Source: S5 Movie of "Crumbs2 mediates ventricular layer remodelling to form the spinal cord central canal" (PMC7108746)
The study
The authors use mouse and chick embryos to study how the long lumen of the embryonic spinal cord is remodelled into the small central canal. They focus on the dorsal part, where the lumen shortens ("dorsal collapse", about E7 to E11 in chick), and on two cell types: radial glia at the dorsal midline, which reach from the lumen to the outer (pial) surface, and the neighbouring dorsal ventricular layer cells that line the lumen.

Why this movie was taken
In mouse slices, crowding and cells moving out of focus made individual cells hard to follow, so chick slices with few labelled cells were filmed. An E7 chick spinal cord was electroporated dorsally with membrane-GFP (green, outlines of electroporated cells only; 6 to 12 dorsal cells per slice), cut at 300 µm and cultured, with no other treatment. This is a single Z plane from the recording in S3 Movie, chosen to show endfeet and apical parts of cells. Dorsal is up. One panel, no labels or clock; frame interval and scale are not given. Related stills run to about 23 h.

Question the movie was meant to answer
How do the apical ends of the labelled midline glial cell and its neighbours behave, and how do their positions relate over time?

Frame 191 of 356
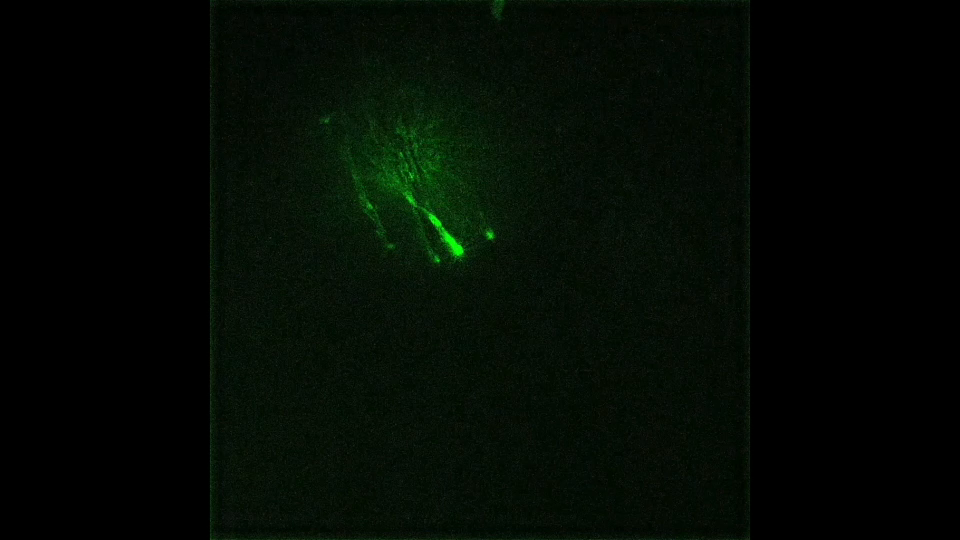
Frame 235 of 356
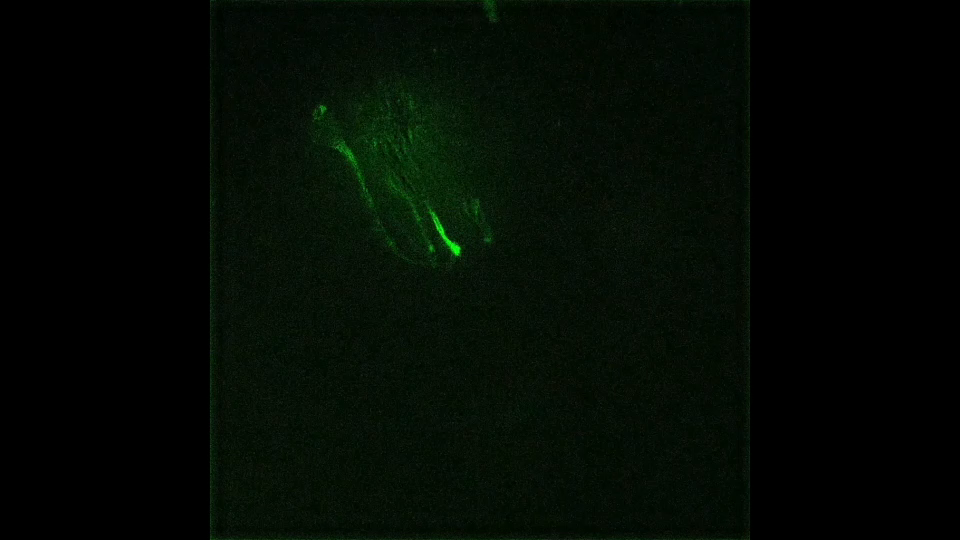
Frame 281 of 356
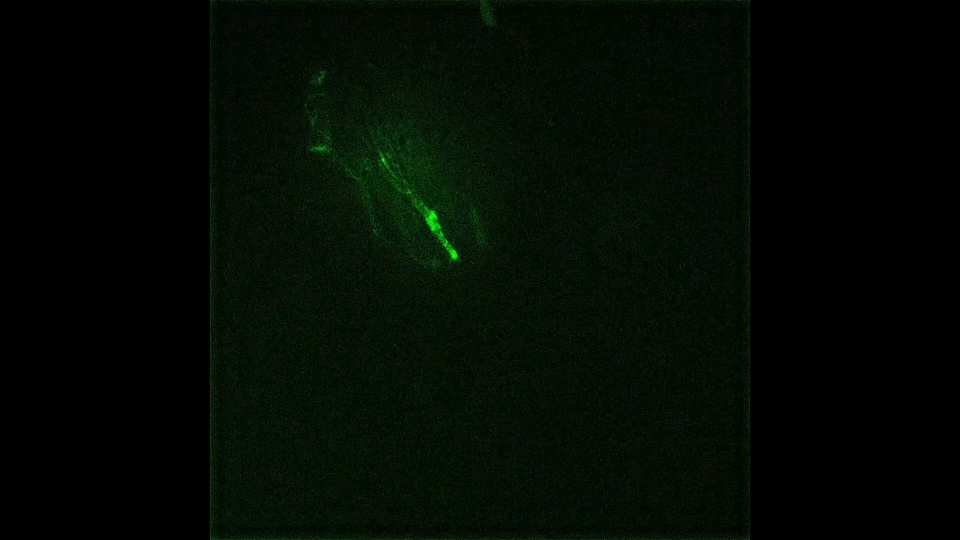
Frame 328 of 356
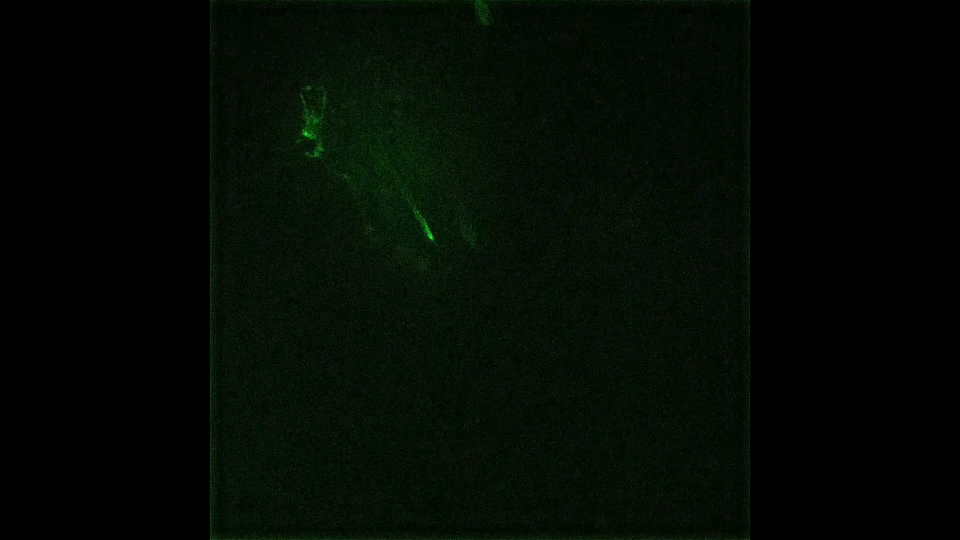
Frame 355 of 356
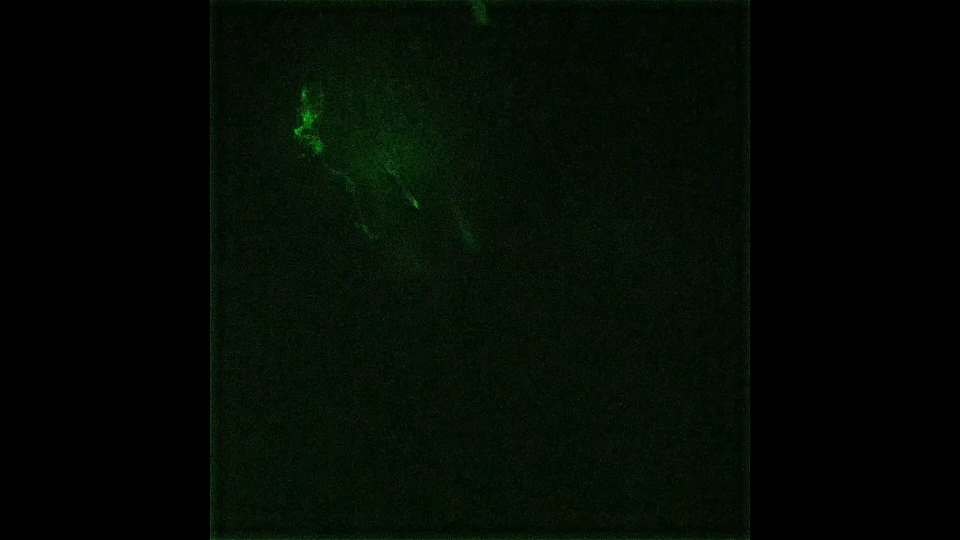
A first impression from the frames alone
A fine membrane thread spans beneath a releasing neighbour along the presumed lumen border. Frames show a very faint curved thread running from the separate cell's lower process, beneath the partner, to a patch beside the bright endfoot. It is clearest at frame 235 and seen again around 281-284, as the partner tip shifts dorsally and then withdraws. Neuroepithelial endfeet are known to make lateral sub-apical protrusions. Inference: a cell that keeps its lumen contact, possibly a midline glial cell, may reach under a leaving cell to hold or pull together the next apical contact. This would give dorsal collapse a mechanical step in addition to neighbours simply leaving. The thread could instead belong to another cell entering the plane, or be stretched apical membrane.

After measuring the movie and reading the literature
Thin glial process under a departing cell
In one chick spinal cord slice, a very thin process from the cell the authors call midline glia is seen beneath a neighbour that is letting go of the central cavity; it is real in a handful of images, and the authors already traced it in colour in their own figure.

What cannot be tested comes first: from one plane and one colour, neither ownership, depth, contact nor force can be established, and the claim rests on one thread, one departing cell and one recording.

Within those limits the first reader saw something real. As a labelled cell withdraws from the lumen, a fine line runs from the separate left-hand cell beneath it to a small patch beside the bright endfoot. Counting distinct images only, the line is brighter than both its sides, beyond all 72 blank paths, in 5 of 11 images tested from frame 235 to 281, most clearly at frames 235 and 278; one of the five is marginal. It can be traced from cell to patch in three. It is absent at frames 238, 241 and 251, and not separable from the glow at the tissue edge at 265-271. A simpler ridge search was useless as proof, because it also fired in many images outside the window. The projection-like S3 movie of the same recording shows the patch but no clear line.

The partner's tip moves from y=264 at frame 225 to y=242 at frame 241, while the bright endfoot stays put. Its first retreat is no later than the first full thread, so this movie does not establish that reaching causes release. The patch may be the partner's remnant, although the partner's own later thread ends 8-10 px away.

The paper already reports the thread. Fig 3C and its coloured version, made from this movie, trace the same curve as the midline glial endfoot, first to one neighbour and then to the next; Fig 3B' draws that cell along the lumen border, and S3B Fig colours a similar process in a second recording. In S6 I see an intermittent fine line, clearest near frame 175, but not one passing beneath a releasing cell. The Discussion proposes that an actin cable could ratchet the endfoot to the next cell and tension the layer. The holding or pulling role is thus the authors' idea too, and untested.

Known relatives are the lateral protrusions of chick neuroepithelial endfeet and the stretching of zebrafish roof plate cells attached to the lumen.

My earlier suggestion of a bridge at frame 51 failed the profile test. A line beneath the tips at frame 118 passes, but in one image, with unknown owner; I give that residue 7%.

Verdict: a confirmed but intermittent thread, already drawn in the source paper; its mechanical meaning is untested.

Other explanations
1. The patch is the partner's residual apical tip, and the line belongs to the left cell or merely meets it: about 15%. For: the patch sits where the partner's tip was (y=264, x=432 at f225), and S3 shows the patch without a clear line. Against: the partner's own thread at f255-258 ends 8-10 px to the side, and at f278 the line enters the patch from the left.
2. Another labelled cell or process entering the plane: about 7%. For: intermittent and weak in S3. Against: joined to the left tip in 3 separate images.
3. Old apical contact being stretched, not a new reach (overlaps with the best explanation): cannot be separated. For: the retreat of the partner starts as early as the thread is seen. Against: f191-211 profiles are negative.
4. Edge of out-of-focus tissue glow, mistaken for a line: about 5% for f235 and f278, but likely enough for f265-271, which I do not count.
5. Deconvolution or compression artefact: about 3% for f235 and f278, more for early rays near the bright endfoot.

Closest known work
Nearest: PMC7108746 (source; opened): same thread, cells and frames, with ratcheting and an actin-tension proposal. Nothing firm is left as new; only the wording differs (holding a contact, against contact before delamination).
PMC8995095 (opened, passages): chick neuroepithelial lateral protrusions and filopodia extend around neighbours to contact non-adjacent cells (mostly 2-3 um; 4.7 um with filopodia), possibly anchoring. Differs: younger neural tube, no midline glia or dorsal collapse.
PMC3567028 (opened, passages): zebrafish roof plate stretches while attached to the receding lumen, Rock-dependent. Tissue-scale, no thread.
PMC6956438 (opened, passages): mouse ventricular layer attrition; no thread in the passages read.
PMC5945229, PMC8460252, PMC5653239: abstracts in search only; delamination integrity, dragging by apical contacts, apical abscission.

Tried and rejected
Mid-gap path scores over all images: too permissive. A longer path search with shifted and blank controls also passed 8/14 and 13/15 images outside the claimed window, so I rejected it as a detector and used a two-sided profile. S3 search and averages did not reliably recover the line. The S6 gap score exceeds blank in nearly all images tested, so only lines also visible by eye were used. Partner-tip thresholding fails after f241, when other bright objects enter the window. An early bridge at f51, kept in my first draft, is dropped. S4 Movie has no comparable cells.

